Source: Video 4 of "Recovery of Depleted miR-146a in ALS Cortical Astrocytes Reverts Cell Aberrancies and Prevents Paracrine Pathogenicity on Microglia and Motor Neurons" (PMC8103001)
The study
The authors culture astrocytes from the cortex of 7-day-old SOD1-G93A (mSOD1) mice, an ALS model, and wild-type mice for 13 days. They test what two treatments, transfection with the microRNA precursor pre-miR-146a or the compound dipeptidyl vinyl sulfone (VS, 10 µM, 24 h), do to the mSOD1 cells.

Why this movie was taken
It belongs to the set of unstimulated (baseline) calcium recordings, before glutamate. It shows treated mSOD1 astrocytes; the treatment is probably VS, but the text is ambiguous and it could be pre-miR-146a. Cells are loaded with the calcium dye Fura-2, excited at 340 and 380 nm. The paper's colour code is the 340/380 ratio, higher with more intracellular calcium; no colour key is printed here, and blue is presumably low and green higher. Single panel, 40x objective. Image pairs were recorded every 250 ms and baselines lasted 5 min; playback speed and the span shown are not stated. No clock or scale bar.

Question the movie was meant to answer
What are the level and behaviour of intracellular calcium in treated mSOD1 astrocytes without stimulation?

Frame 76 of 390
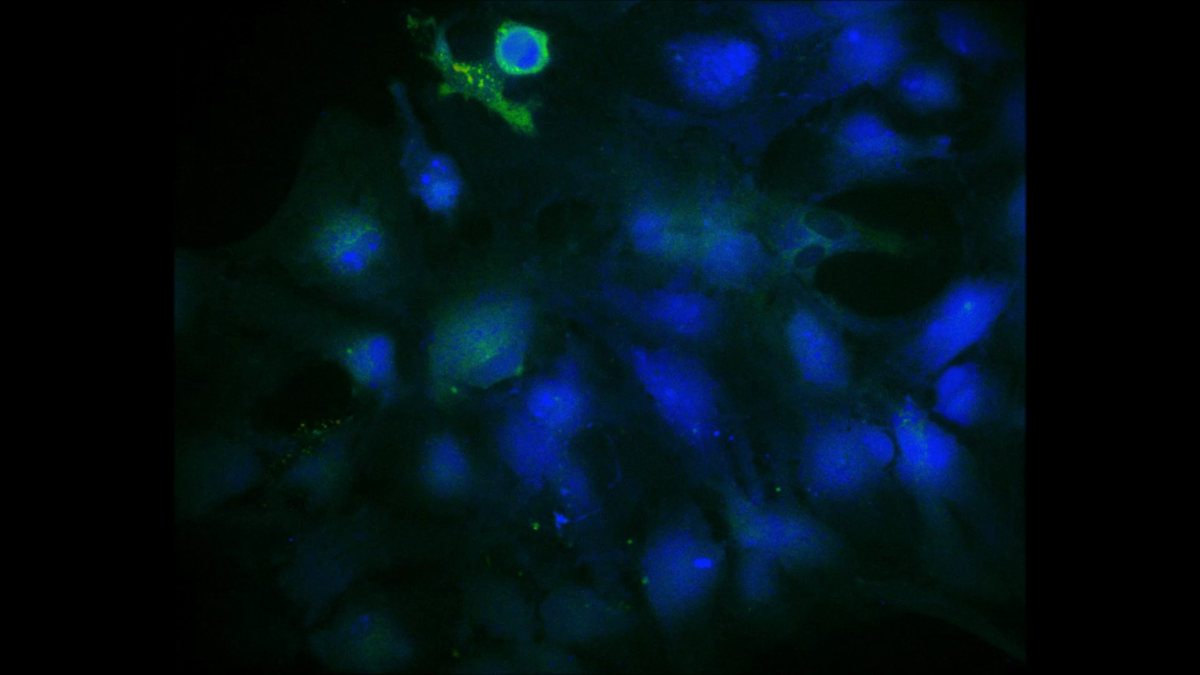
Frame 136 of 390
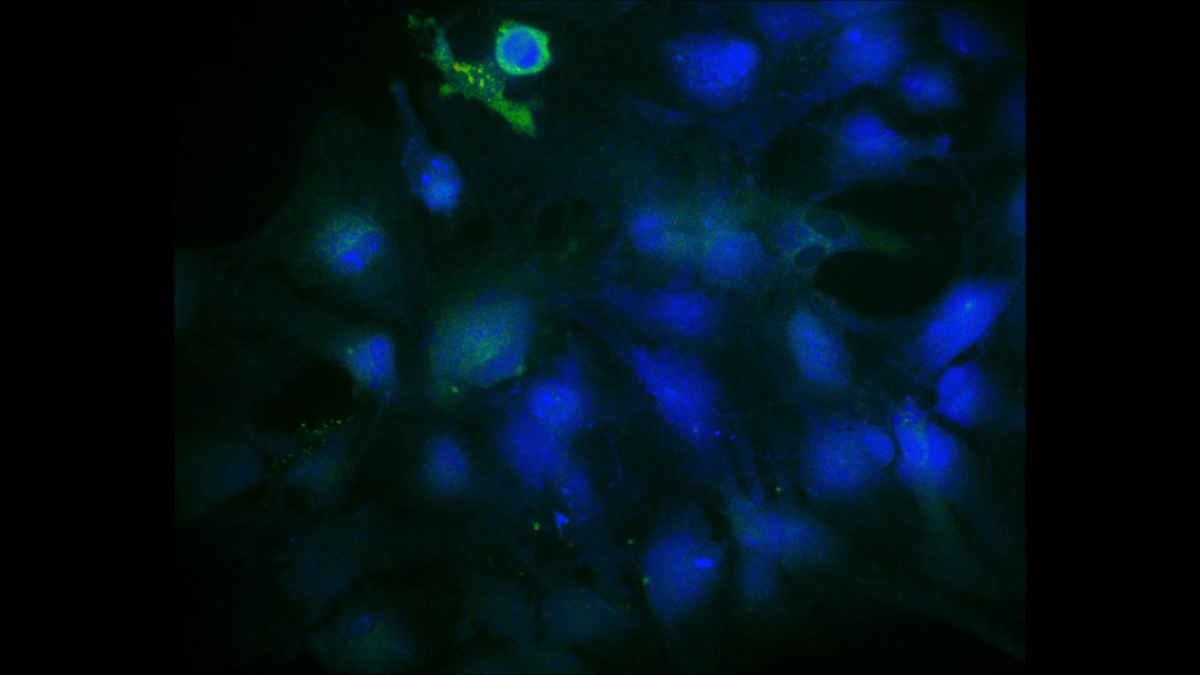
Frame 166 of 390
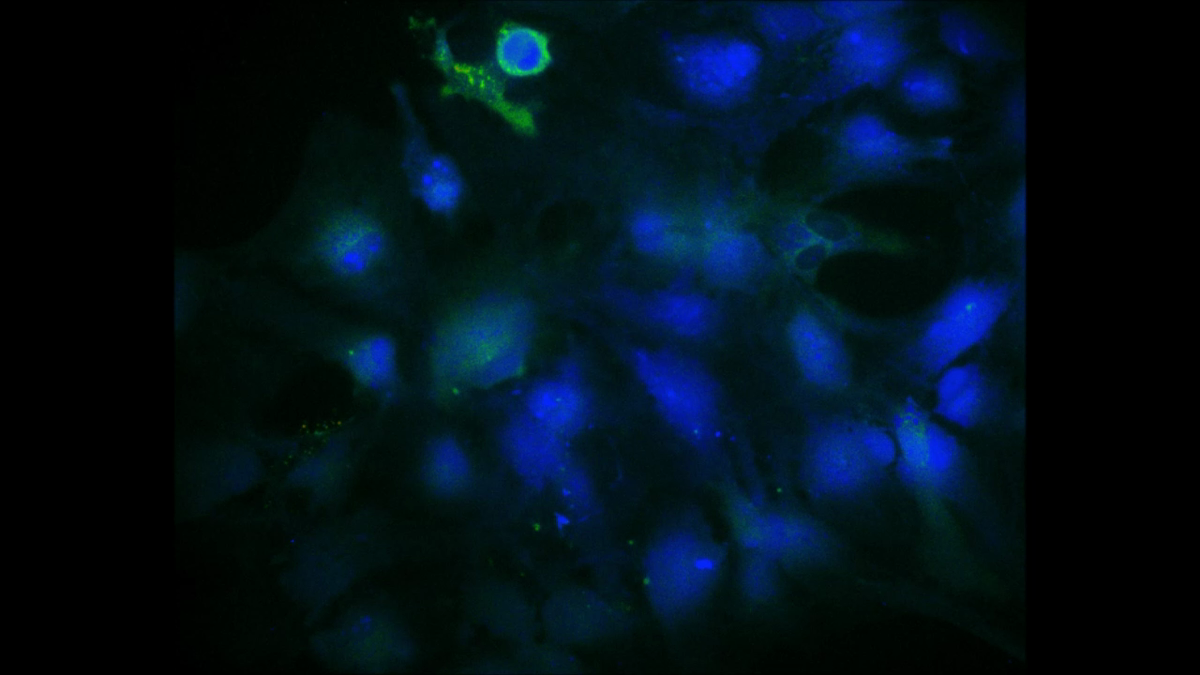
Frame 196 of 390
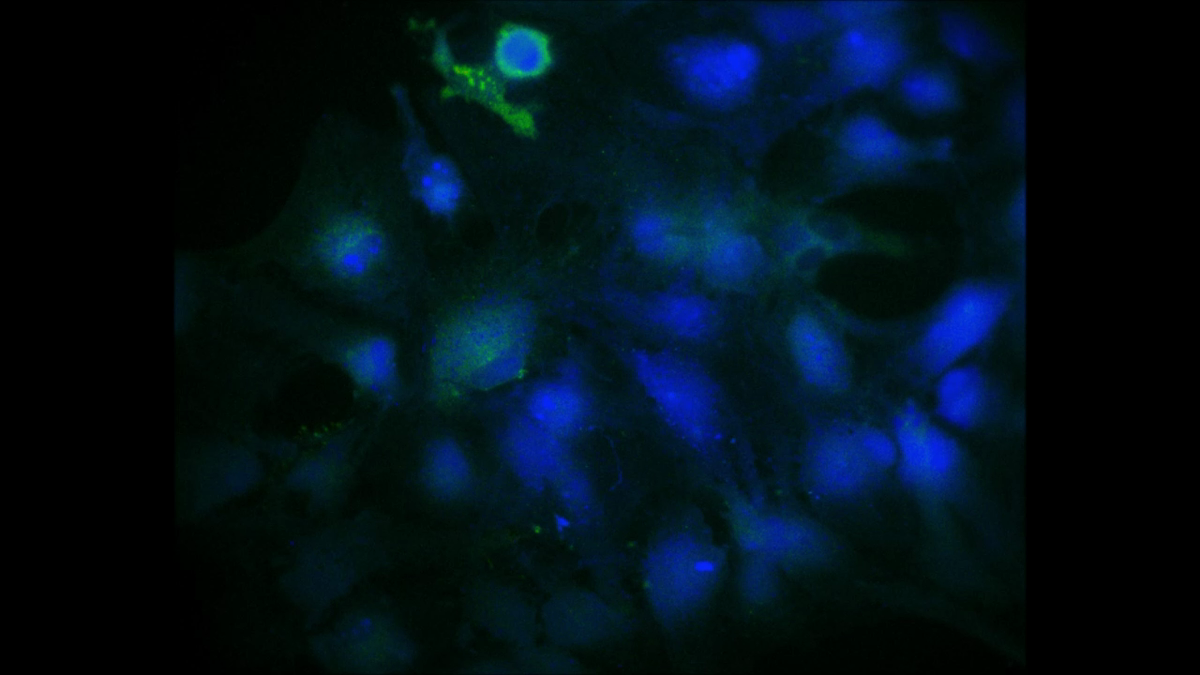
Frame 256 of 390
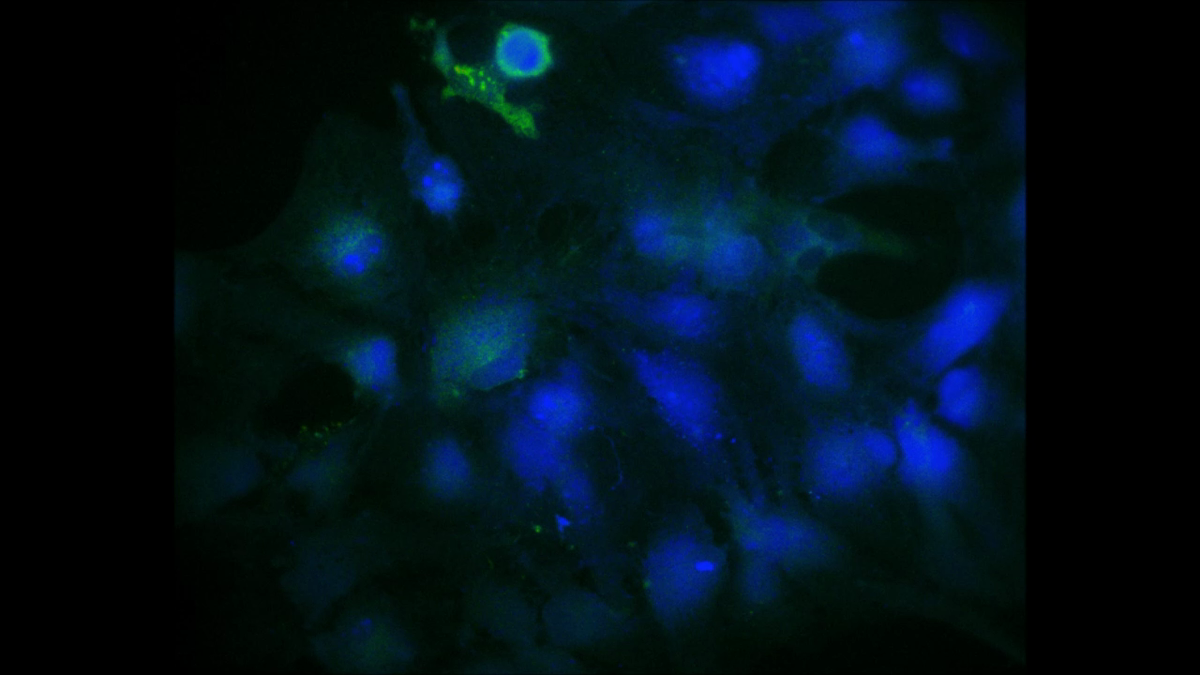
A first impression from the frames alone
The process brightens one image before the soma and reaches a higher-ratio display than the soma at the peak. Seen: the proximal process is raised at 136-140 while the soma stays near rest. At 151-162 soma and process are both high, and the process is shown at a higher-ratio colour than the soma. By 166 the process has fallen almost fully while the soma is still about halfway. Start and recovery in the process therefore both lead the soma. Known: astrocyte processes have a high surface-to-volume ratio and can start calcium events through entry or IP3 receptors. Inference: the process starts the event and clears it faster. The lead rests on one stored image, and the higher colour in thin cytoplasm may partly reflect uncorrected background.

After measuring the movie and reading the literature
Calcium rise starts in one astrocyte's arm
In one resting ALS-model astrocyte (one of three cells checked closely), calcium rose at the base of a long arm one stored picture, perhaps 10 seconds, before it rose clearly in the cell body; the two then recovered by similar fractions, and neither of the other two cells started in the arm first.

Two limits come first. The raw 250 ms pairs and any drug test are missing, so cause and mechanism are untested. And the repeat check went against a rule: onset was process-first in 1 of 3 cells followed closely.

Astrocytes signal with calcium, and a signal need not begin in the cell body. The first reader saw one resting, treated ALS-model astrocyte whose process seemed to light before its soma, reach a higher ratio and clear sooner. Only the first claim holds, for one event.

The movie contains 26 stored images, each repeated for 15 frames. Fig 4 traces suggest roughly 10 s between samples (by eye).

In image 136, a patch at the base of the process shows 35-49% of its eventual colour rise, up to 13 standard deviations above rest. Most of the soma shows 4-10%, at most 2.7 standard deviations, so the soma may have just begun. The middle and outer process show about 10-15%. The three strongest of 676 tiles in that image are in this process. Nothing moved or blurred between 121 and 151, and neighbour light does not hide a comparable soma rise. By 151 process and soma are lit as one strip. A spot near the process base therefore leads, and soma and outer process follow. Two independent events, or an overlapping thin cell, cannot be excluded.

Recovery differs from the report. At 166 the proximal process keeps 38% of its rise and the soma 44%, and values stay close after background subtraction. The process looks extinguished because it is dim. The outer process keeps less, mostly 24-36%, but the view begins to shift there.

The greener process at the peak does not prove higher calcium. It is greener in every resting image, as are cell-poor areas, and the uncorrected relative rise is equal, 1.23 against 1.24. Against my reading, subtracting nearby background gives 1.41 against 1.29. This stays open.

Elsewhere, in Video 3 a process and its apparent soma begin in the same image, though the process peaks and clears first. In Video 8, under glutamate, one elongated cell is body-first twice. Videos 1, 2 and 6 were only screened.

The paper reports ratio and transients per cell, without compartments, and its example treated traces show no such baseline event. Process-to-soma spread over seconds is described in hippocampal astrocytes in vivo (PMC11089000). What is left is a single example in a cultured SOD1-G93A cell.

The treatment is also uncertain: Videos 3 and 8 share a field, so Video 4 may be pre-miR-146a.

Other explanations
1. Two separate events: a local process transient at 136, then an independent whole-cell event by 151 (about 18%). For: gaps of about 10 s. Against: same strip, consecutive images. Cannot be excluded.
2. A second, overlapping thin cell produced the early rise (about 7%). For: no cell label; a neighbour overlaps at the soma edge where amplitude dips (y470-480). Against: the hot spot keeps the process outline.
3. Soma rise hidden by palette floor, thickness or neighbour light (about 3%). For: part of the resting soma is near the darkest blue (index 0.15 against 0.13). Against: dilution and sensitivity tests; the upper soma, well above the floor, also shows only 0.03-0.07.
4. Drift, focus, exposure or compression (about 2%). Against: no shift 121-151; the rise is local.
5. For the higher colour in the process: background and out-of-focus light rather than higher calcium. Cannot tell (about 60% background). For: same bias at rest, greenish cell-poor areas, equal relative rise before correction. Against: subtracting nearby background makes the process higher (1.41x against 1.29x); but neighbour light in the soma could equally lower the soma.
6. Faster clearance in the process: not supported for the proximal process; possible but weak for the outer process. In Video 3's cell the process did clear first, which favours it in that cell.

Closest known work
Nearest: PMC11089000 (opened): hippocampal astrocytes in awake mice; calcium on average moves from processes to soma over several seconds, with some somata not delayed and much local activity. Same: process before soma, seconds, not universal. What is left as new: one example in a cultured, treated SOD1-G93A cortical cell, starting at a process base with the outer process also late.
PMC6726244 (opened): model paper; its introduction says spontaneous astrocyte signals, including in culture, can be local, propagate along processes or become whole-cell events, with IP3 and calcium-induced release as the accepted route.
PMC7957061 (opened): model; high surface-to-volume processes generate spontaneous fluctuations through NCX; far thinner processes.
PMC9856934 (opened): cultured rat hippocampal astrocytes, measured at somata; discusses fluctuations being likelier in distal processes.
PMC6829245 (opened): SOD1-G93A spinal astrocytes; altered store-operated entry, whole-soma ROIs; no compartment order found in the passages read.
PMC5776331 (opened): closely matching imaging set-up, ATP-evoked; no soma/process timing found in the passages read.
PMC12204480 (abstract only): astrocyte compartments in Alzheimer mice.

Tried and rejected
Whole-field flicker: image medians vary by about 0.01 in the index, far below the event, though it can account for much of the small rises elsewhere at 121 and 136. Drift and focus: negligible before 166, about 0.9 px (0.25 px locally) at 166. Palette floor and neighbour light masking the soma: do not reproduce the delay. Faster recovery of the proximal process: not supported. A wave arriving from the cell near (820,350), raised at 106-121: noticed in the change maps, no path seen, not tested. Distal background-subtracted peak (1.25) discarded because almost no signal is left after subtraction. Approximate ratios assume Fig 4A's key and that G+B tracks summed intensity; used only for comparison. My earlier draft argued that the later fall of the soma below rest rules out clipping; withdrawn, because it follows the view shift.

